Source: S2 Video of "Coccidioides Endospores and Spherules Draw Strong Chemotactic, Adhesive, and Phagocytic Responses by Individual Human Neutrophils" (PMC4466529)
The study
The authors use two facing micropipettes to set up one-on-one encounters between single human neutrophils and single particles of the fungus Coccidioides posadasii (small endospores, 2–7 µm, or large spherules), and film how the immune cell behaves.

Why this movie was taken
It shows contact experiments with endospores. Neutrophils isolated from human blood start out round and non-adherent above a PEG-coated coverslip. A neutrophil is held by gentle suction at a pipette tip; a thimerosal-inactivated endospore is brought into contact with it by an opposing pipette and then released. The buffer contains 10% heat-treated autologous serum. Transmitted-light video, no fluorescent markers, 63× objective, room temperature. Three experiments play one after another, with on-screen labels ("Example 1" and so on). Playback is about 90 times real speed; no clock is visible in the frames supplied, and many consecutive frames are duplicates. Scale bar 10 µm.

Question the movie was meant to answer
What, if anything, happens to the shape of the neutrophil and to the position of the endospore after the two are brought into contact?

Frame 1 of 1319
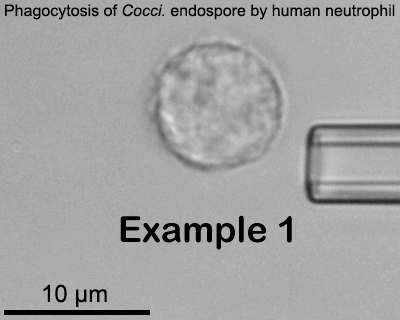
A resting human neutrophil is waiting here, with no target yet. It is a round cell about 8.5 µm across, with a nearly smooth outline and no pseudopod or leading edge, so its cortical actin and membrane tension are probably holding it close to a sphere. The mottled interior fits a cytoplasm packed with granules around a lobed nucleus, although the lobes cannot be picked out in transmitted light. The PEG coating denies it a surface to spread on, so the round shape suggests that isolation has not activated it.

Its partner will be a killed *Coccidioides* endospore, not yet in view. The serum here is heat-treated, which matters for recognition: on zymosan, serum heated to 52°C or more no longer deposits complement C3b but still deposits IgG [PMC3551912]. Fcγ receptors, together with CR3 binding wall glucans directly, are therefore likelier receptors than those for complement fragments. Either could trigger local actin assembly that pushes membrane around the target; membrane wrinkles supply the extra area, and the cortex then contracts back to a sphere.

An empty pipette stands beside the cell but does not yet hold it, so this is the unstimulated baseline. Because the endospore is inactivated and will be placed by pipette, later protrusion or inward movement after release should reflect the neutrophil's own response rather than fungal growth or a chance encounter.

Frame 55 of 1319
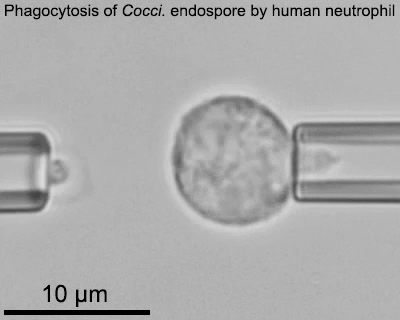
The neutrophil is now held but still appears at rest: it has not visibly responded to the endospore. Suction has drawn a tongue of cell into the pipette, and this tongue grew from about 1.5 to 3 µm while the body outside stayed round, near 8.8 µm across. Such easy deformation fits a soft cytoplasm under low cortical tension, with membrane folds probably supplying the extra surface. The tapered tip is less like the smooth cap expected from passive inflow, so weak local actin activity there is possible, though suction alone may explain the tongue.

The endospore has just appeared at the facing pipette's mouth, its dark body about 7 µm from the cell and a faint arc outside it that may be the spore's envelope. In untreated serum, complement acting on a fungal surface releases C5a, which can make neutrophils extend a pseudopod before contact. Heat treatment of the serum removes most of that signal: serum heated to 52°C suppressed chemotaxis toward zymosan completely [PMC3551912]. The lack of any protrusion toward the endospore is what such serum predicts, although the exposure so far is brief.

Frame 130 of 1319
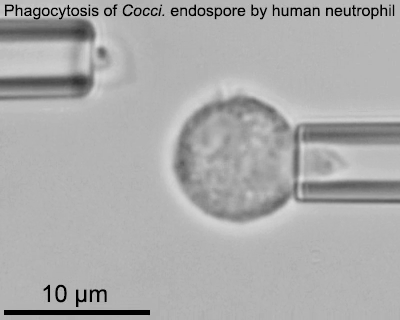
The neutrophil shows a small burst of membrane activity but no clear response to the still distant endospore. Fine, thin projections have just appeared on one flank, where the outline was smooth, soon after the endospore was moved to a new position roughly 7 µm from the cell. They look like small ruffles or filopodium-like folds, so local actin assembly is the likely cause.

Spontaneous ruffling is a better reading than chemotaxis. The projections do not point squarely at the spore, the body remains round with no sustained pseudopod, and a slight corner that faced the spore's earlier position faded quickly. Heat-treated serum should also generate little C5a, the diffusing cue that would carry such a signal. In a companion recording in untreated serum, a neutrophil near an endospore instead sent out a pseudopod several micrometres long toward it and re-aimed as the spore was moved; nothing of that size or direction appears here.

The tongue in the pipette turned blunt, then tapered again, with little net lengthening, so its shape fluctuates with cortical activity or suction and is no sign of steady polarization.

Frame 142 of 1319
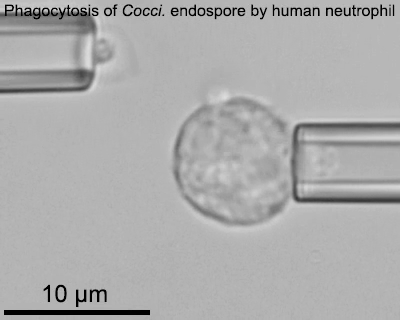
The neutrophil is keeping up local membrane activity on the same flank, still without touching the endospore. The separate fine projections have given way to one low, blunt bump about 1.5 µm wide, on the side of the cluster nearer the spore, while the projection farther from it is no longer visible. Because the bump lasts through the interval, a small actin-driven ruffle is more likely than a passing flicker. Its brightness and the changed cell texture come from a shift of focus, so they do not show growth or internal rearrangement.

This adds little to the case for chemotaxis. The bump points some 35° away from the spore, it is far smaller than the pseudopods neutrophils send toward endospores in untreated serum, and the rest of the cell stays round, about 8.8 µm across. With complement largely inactivated by heating the serum, spontaneous ruffling remains the simpler explanation.

The tongue's tip has rounded again without lengthening, as expected if it only fluctuates under suction.

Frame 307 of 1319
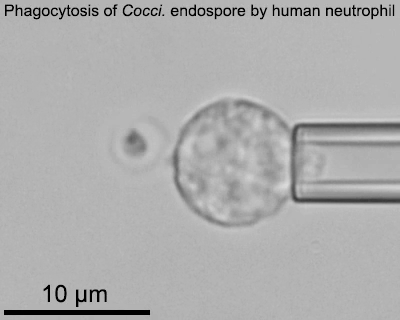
The endospore has been brought against the neutrophil and released, but the cell is not yet engulfing it. The pipette that carried it has withdrawn, leaving its dark body about 2 µm from the cell surface. A pale ring stays around that body as focus changes, so it is probably the spore's transparent envelope, roughly 3.5–4 µm across. At placement the envelope's edge reached the cell, so the two probably touched, and afterward less than about 1 µm separated them.

The endospore wobbles and changes focus, yet stays near the cell. A free particle this small should diffuse away within minutes, so a fine membrane strand or weak receptor binding probably tethers it. In other work in heat-treated serum, neutrophils sometimes needed prolonged contact to adhere firmly to zymosan [PMC3551912].

A tiny projection has appeared on the spore-facing side and lasted into this frame, reaching toward the envelope, so local actin assembly or a pulled membrane tether is plausible. The bump formed before contact has gone, as expected of transient ruffling. No phagocytic cup surrounds the spore.

The aspirated tongue has shortened from about 3 to 2.2 µm and stayed short, through higher cortical tension or gentler suction, while the body remains about 8.8 µm across.

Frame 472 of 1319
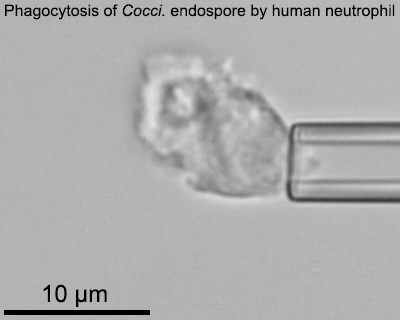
The neutrophil has turned its tiny spore-facing projection into a large pseudopod and has apparently engulfed the endospore. Pointed extensions first bridged the gap, then the pseudopod ballooned to roughly 5 µm across while the cell body stayed round behind a narrow neck. Such local growth fits receptor-driven actin assembly, probably through Fcγ receptors and CR3 because heated serum deposits little complement, with the remaining cortex still quiet.

The endospore first moved outward by about 2 µm while the pseudopod filled only the gap beneath it. It then moved inward by about 4–5 µm as the pseudopod spread around it and the neck widened. An actin-filled pedestal probably pushed it before enclosure, and contraction drew it in. In other work, neutrophils push zymosan out by about 0.8 µm when it is opsonized in 52°C-treated serum, but hardly at all when it also carries complement [PMC3551912]. With the pipette gone, inward transport must be the cell's work.

The body shrank to about 7 µm as the pseudopod grew, consistent with cytoplasm flowing forward. Now body and pseudopod are merging into a ruffled, elongated cell. Cytoplasm surrounds the spore's outline, although this view cannot prove the phagosome has sealed. The lasting growth strengthens the earlier reading of local actin assembly over a passively pulled tether.

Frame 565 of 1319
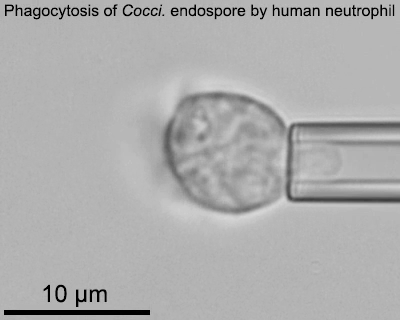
The neutrophil has retracted the engulfing pseudopod and is returning toward a sphere with the endospore inside. The pseudopod folded into the body first and quickly; the remaining ruffles smoothed more slowly, leaving a cell about 8.4 µm across with a mostly even outline. As actin assembly at the spore presumably declines, cortical actomyosin tension can pull the cell round again.

The mechanical response may not be over, however. A blurred shadow has newly appeared beyond the spore-bearing side, after the ruffles there had smoothed. It may be the start of another, out-of-focus protrusion.

The endospore came about 1.5 µm closer to the pipette mouth, mostly early on, and stays just under the membrane. Its retention through rounding strengthens the case for a closed phagosome, though sealing is still not resolved. A straight boundary beside it became distinct for much of the interval and is now fading; it may be the fold between merging pseudopod and body, or a phagosome edge.

The aspirated tongue lengthened from about 2 to 3.6 µm, beginning as the pseudopod folded back, so the cortex is probably relaxing from its tension during engulfment, unless suction rose.

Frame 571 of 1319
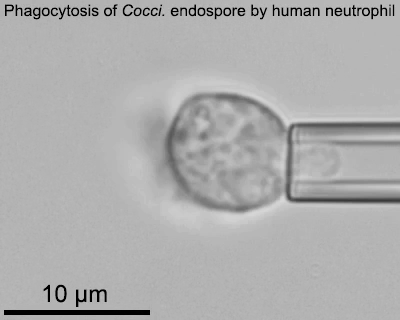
The neutrophil stays round at about 8.4 µm over this short interval, with the endospore held just under the membrane on the side away from the pipette, but it is sending out membrane again. The blurred shadow beside the spore-bearing flank has darkened and crept slightly farther out, so it is more likely a new, out-of-focus protrusion than a ruffle being withdrawn.

A brief change of focus through the cell showed a rounded, bright region about 3–4 µm across at the spore's site, with cytoplasm beside it. This fits an endospore in a phagosome and supports internalization over mere surface attachment, but it does not prove the phagosome has sealed. The sharper mottling of the cytoplasm comes with the refocusing, so it is not evidence of granule movement or fusion.

The slight shoulder over the spore has smoothed a little, so the rest of the cortex is probably still rounding. The aspirated tongue holds at about 3.5 µm, suggesting that cortical tension and suction are near balance.

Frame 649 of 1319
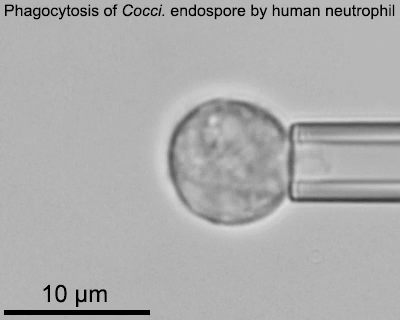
The neutrophil has pulled in a last pseudopod and finished rounding up around the endospore. The faint shadow on the spore-bearing side first grew into a tapered, out-of-focus protrusion reaching about 3.5 µm past the body, then withdrew completely. Residual actin assembly probably drove this late burst, perhaps through lingering receptor signalling, before cortical contraction prevailed. A soluble attractant is less likely in heat-treated serum.

As the protrusion withdrew, the tongue in the pipette shortened from about 3.5 to 2.7 µm and the body became rounder and taller, about 8.7 µm. Rising cortical tension, with cytoplasm returning to the body, would explain both, though weaker suction could also shorten the tongue.

The endospore stayed inside throughout. For a time it lay in a distinct oval compartment about 4 µm long, with cytoplasm between it and the cell edge, strengthening the case for a phagosome. The compartment's present faintness probably reflects focus, so it is not evidence of digestion.

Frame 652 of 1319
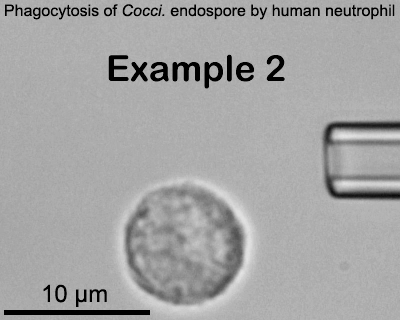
A second experiment begins here with a new neutrophil at rest, so the jump from a held to a free cell is a cut and not something the first cell did. This neutrophil is round, about 8.2 µm across, with no pseudopod or leading edge, and it sits a few micrometres from an empty pipette with no endospore in view. Cortical tension is probably keeping it near-spherical, as in the first cell before contact. Its edge is slightly uneven, which fits a folded membrane holding spare area for later spreading, though such fine relief is close to the resolution limit. The mottled interior again fits granules around a lobed nucleus.

The first cell was last seen round with its endospore retained, so its whole response was transient. This cell can now test whether the delayed pseudopod and the outward-then-inward movement of the endospore are a repeatable programme or one cell's peculiarity.

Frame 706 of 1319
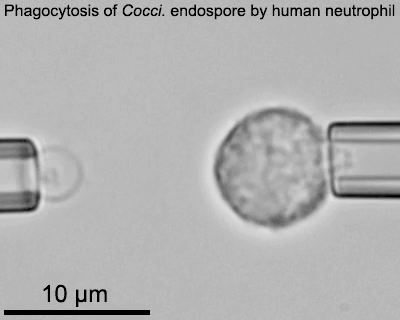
The second neutrophil has been caught by gentle suction but still appears unstimulated: its body outside the pipette remains round, about 8.3 µm tall, with no pseudopod. Its aspirated part went from barely entering the pipette to a faint, uneven tongue about 1.5 µm long, while the body hardly changed. Suction against a soft, low-tension cortex explains this, with membrane folds probably supplying the extra surface; the cell's move to the pipette was likewise imposed, not migration.

The endospore now sits at the facing pipette, about 9 µm from the cell. It is a pale sphere about 4 µm across with a thin rim and a small darker inclusion, so it has the same build as the first spore: a dense body inside a transparent envelope.

The neutrophil's spore-facing side looks slightly more angular than just before. Refocusing or cell rotation is the likely explanation for so small a change, because heat-treated serum should leave little C5a to signal across the gap.

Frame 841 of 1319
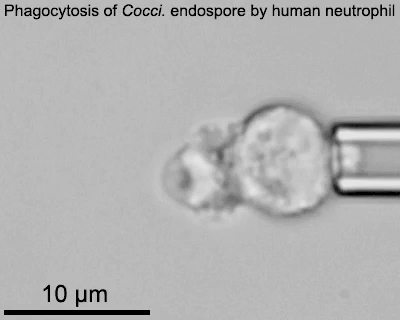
The second neutrophil is engulfing its endospore, repeating the first cell's push-then-pull programme. The endospore was set against the cell and released, then stayed at its edge, probably held by receptor binding or a fine tether, while the cell remained round for a long lag. During that lag only a faint, tiny projection showed between cell and spore. Nothing formed while the spore was still held at a distance, so the response appears to depend on contact and on receptor signalling that takes time to build up.

Then, quickly, a ruffled pseudopod erupted only at the spore-facing side and drove the endospore about 1.6 µm outward. A growing actin network beneath the bound particle, not yet spread around it, would explain this push. Since then the pseudopod has broadened to about 6 µm and advanced along the endospore's flanks, as the endospore moved roughly 1.6 µm back inward. Continued cup growth with actomyosin contraction is likely.

The main body has narrowed to about 7.7 µm tall but stays round, consistent with cytoplasm entering the pseudopod. The endospore's far side may still be exposed; closure is not resolved.

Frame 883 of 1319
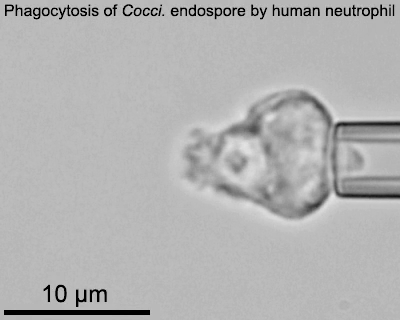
The second neutrophil has wrapped its endospore and is drawing it into the body, so the pull phase now dominates. Its pseudopod first thickened along both flanks, then carried its ruffled rim past the spore's far side, and finally narrowed into a tapered tip about 2.5 µm beyond it. Such an advancing, converging rim fits receptor-guided actin assembly followed by contraction at the cup margin. Cytoplasm now borders the spore on all visible sides, although membrane sealing remains unresolved.

The endospore's inclusion moved about 3.7 µm inward at a fairly steady pace, beginning before the rim had converged, so transport apparently does not wait for closure. Actomyosin tension in the cup walls probably pulls it.

The body, round until mid-interval, has flattened to about 5 by 9 µm against the pipette mouth. Compression by the incoming spore and contracting pseudopod would explain this, as the aspirated tongue stays near 1.8 µm and gives no sign of stronger suction.

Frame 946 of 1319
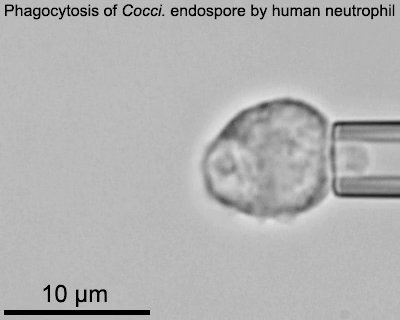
The second neutrophil has retracted its pseudopod and is rounding up around the endospore, as the first cell did. The tapered tip beyond the spore withdrew first, by about 2 µm, while the body spread sideways to nearly 10 µm against the pipette mouth. Continued contraction of the pseudopod probably caused both. Ruffles then smoothed more slowly and the body recovered to about 8.6 by 8.2 µm, consistent with actin assembly ending and cortical tension minimizing surface area.

The endospore's inclusion moved inward by less than 1 µm more, then about 1.5 µm outward as the flattened body rebounded. This late outward movement is probably displacement by cytoplasm and nucleus refilling the space behind the spore, since no pseudopod is growing. The spore stays just under the membrane, so retention through rounding supports a closed phagosome, though sealing remains unresolved.

A dense patch beside the spore may be a leftover membrane fold. The aspirated tongue lengthened slightly, to about 2.4 µm, hinting at cortical relaxation or changed suction.

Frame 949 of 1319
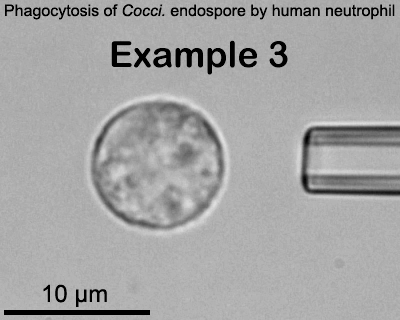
A third experiment begins with another resting neutrophil, so the change from a spore-containing, held cell to a free one is a cut. This cell is almost perfectly round, about 9 µm across, with a smooth edge and no pseudopod or ruffle, and it floats about 5.5 µm from an empty pipette with no endospore in view. Uniform cortical tension probably keeps it spherical, with spare membrane stored in folds too fine to resolve here. Its slightly larger size than the earlier cells is within ordinary variation between neutrophils and is no sign of activation. A few darker patches inside may be nuclear lobes or granule-rich cytoplasm; transmitted light cannot tell which.

The second neutrophil was last seen still slightly drawn out over its endospore, so its final rounding was not shown. Two cells have now shared the sequence of lag, local pseudopod, outward push, inward pull and retraction; this quiet baseline allows a third test.

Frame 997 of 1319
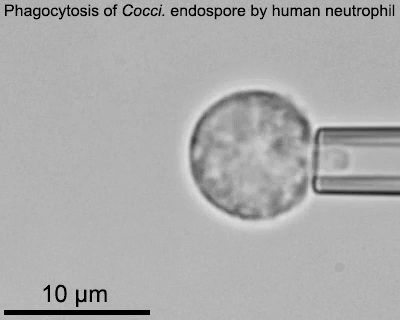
The third neutrophil has been caught by gentle suction and still looks unstimulated. It stayed round and free for most of the interval, then was drawn quickly onto the pipette mouth. Flow carried it there: no pseudopod or leading edge formed, and migration is unlikely in a cell with nothing to grip.

The neutrophil has yielded a rounded tongue about 2.3 µm long, while its outer body remains about 8.8 µm tall, flattened only where it meets the pipette. This fits a soft, viscous cytoplasm under low cortical tension. The tongue holds only about 2% of the cell's volume, so the body hardly shrinks. The few percent of extra surface probably comes from unfolding membrane; in other work, neutrophils can more than double their apparent area this way, leaving ample reserve for engulfment.

Slight edge roughness beside the mouth is probably suction puckering, although weak ruffling is possible. With no endospore in view, this is the held-cell baseline.

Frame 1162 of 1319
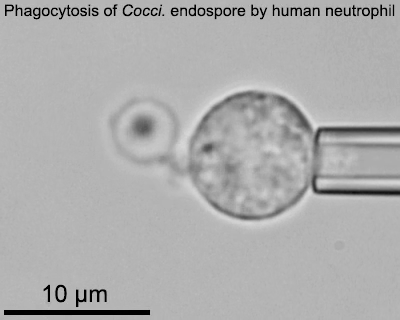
The third neutrophil has begun its local response to the endospore after a long quiet lag. A pipette carried the endospore to the cell early in the interval and released it almost touching; the cell made no pseudopod during the approach. Only late did a thin, irregular projection form, and it now bridges from the spore-facing side to the endospore's near edge, while the rest of the cell stays nearly smooth and about 8.8 µm across. Receptor-triggered actin assembly probably drives it, though a membrane tether stretched by the drifting spore could look similar.

The endospore, about 4.5 µm across with a clear thin envelope, stayed beside the cell after release. It swung around the cell's flank and changed focus, as expected of a loosely tethered particle. Its centre is now about 1 µm farther out than when the two nearly touched. This could be the start of the outward push, but rocking on a tether contributes.

The tongue in the pipette was faint and about 2 µm long through the lag and has begun to lengthen, to about 2.8 µm, so the cortex or cytoplasm may be softening as the response starts, unless suction rose. No cup surrounds the spore yet.

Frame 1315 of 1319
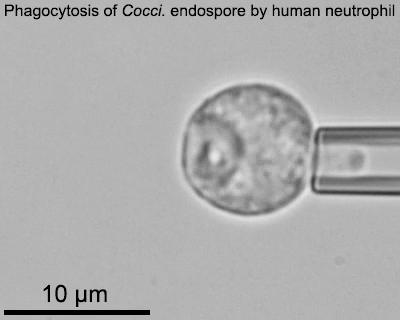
The third neutrophil has completed the same programme: local pseudopod, outward push, inward pull, then rounding. Its thin projection thickened into a short stalk that filled only the gap beneath the endospore while the spore moved about 1 µm farther out, favouring an active, actin-filled pedestal over a passive tether. Only then did a ruffled pseudopod spread around the endospore.

The endospore then moved some 5 µm inward as the pseudopod broadened and the body narrowed to about 6.6 µm along the pipette axis. Cup contraction and rising cortical tension probably supplied this pull. A lobe beyond the spore and a fin-like ruffle on the flank withdrew afterward, as the spore almost stopped.

The tongue went through its own cycle. It lengthened from about 2.8 to nearly 5 µm while the pseudopod formed, shortened quickly to about 2 µm as the endospore was drawn in, then lengthened again to 3.5 µm during rounding. Unless suction changed, the cortex yielded at first, stiffened during the pull and relaxed afterward. In other work, neutrophil cortical tension rises about tenfold during zymosan engulfment and is thought to drive inward motion [PMC3029235].

The neutrophil is now smooth and about 9 µm across. The endospore lies within a compartment just under the membrane, supporting a phagosome without proving it sealed.

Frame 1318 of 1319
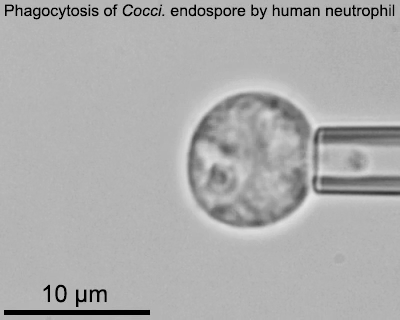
The third neutrophil stays rounded with its endospore inside, and no new pseudopod or expulsion follows. The slight bulge over the spore has flattened by about 0.5 µm and the outline is more even, so cortical tension is probably finishing the rounding. The aspirated tongue is unchanged, giving no sign of a change in tension or suction.

The cell body has shifted about 0.7 µm sideways at the pipette mouth, and the endospore's dark inclusion moved with it, swinging slightly around the cell while staying just over 2 µm from its centre. Passive rolling could explain this better than active transport. The change is abrupt and comes with a new focus, so the altered mottling and pale zone beside the spore are not evidence of granule fusion or phagosome swelling.

All three neutrophils deformed locally, pushed the endospore outward and drew it in; the first and third then rounded up, and the second was still rounding when last seen. This supports a repeatable phagocytic programme, although phagosome sealing and killing remain untested here.

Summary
The serum here is heat-treated. On the fungal model zymosan, serum heated to 52°C or more no longer deposits complement C3b and supports no chemotaxis, but it still deposits IgG, and neutrophils still engulf particles placed against them [PMC3551912]. Fcγ receptors and CR3 binding wall glucans are therefore the likelier triggers; the movie itself identifies no receptor. Local actin assembly then extends membrane, and cortical tension later restores a sphere. Times are frame numbers, since the real frame rate is not given.

Three resting neutrophils start round, 8–9 µm across (frames 1, 652, 949). None sends a pseudopod toward its endospore before contact; cell 1 shows only a small, misdirected ruffle (about 127–157). Each endospore is set against the cell and released (by about 202, 733 and 1015). After a quiet lag the cell forms a pseudopod only on the spore-facing side: from about 330 in cell 1, 810 in cell 2 and 1150 in cell 3. Each endospore moved outward by about 1.5–2 µm while membrane filled only the gap beneath it, then inward by several micrometres as the pseudopod surrounded it and the main body narrowed. Actin growth probably pushed, and contraction probably pulled.

The pseudopods then retracted. Cells 1 and 3 became round with endospores inside (649, 1315–1318), although cell 1 made one late protrusion first (about 565–616). Cell 2 was still slightly drawn out when last seen (946).

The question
The neutrophil changes from a sphere to a locally deformed cell with a large pseudopod, engulfs the endospore and rounds up again. The endospore is first pushed outward, then drawn into the cell, where it stays just under the membrane.

The movie answers this clearly for shape and position: compare frames 307, 370, 472 and 649 in cell 1; 733, 829, 883 and 946 in cell 2; and 1108, 1168, 1222 and 1315 in cell 3. With the pipette withdrawn, the inward movement must be the cell's work. The exact moment of contact, phagosome sealing and killing are not resolved, and three cells cannot show how often this happens.

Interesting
1. The neutrophil pushes its target away before ingesting it. Actin may assemble beneath the bound patch before the cup spreads around it. With zymosan, this push was about 0.8 µm after opsonization in 52°C-treated serum but only 0.1 µm when complement was also bound [PMC3551912], so it may reflect weak anchoring of the engaged receptors to the cytoskeleton. I am confident of the movement, less of the cause. Endospores carrying complement, tested with the same chemotaxis-free buffer, should be pushed less if this is right.

2. In cell 2, the endospore moved inward before the pseudopod's rim converged (841–883), so pulling may not require phagosome closure. Confidence is moderate, because the view is a single plane. A membrane-impermeant dye that labels only exposed spore surface would time closure against transport.

3. The aspirated tongue follows the response. In cell 3 it lengthened to nearly 5 µm as the pseudopod formed (1150–1195), shortened to about 2 µm as the endospore was pulled in (by 1216), and lengthened again during rounding. Cell 1's tongue shortened after the spore was placed, stayed short through engulfment and lengthened from about 484. Tension may rise across the cortex during the pull and then relax, even though protrusion stays local. Confidence is low: cell 2's tongue changed little and suction was not shown. Recording pressure and tongue length together, with and without myosin inhibition, would test this.

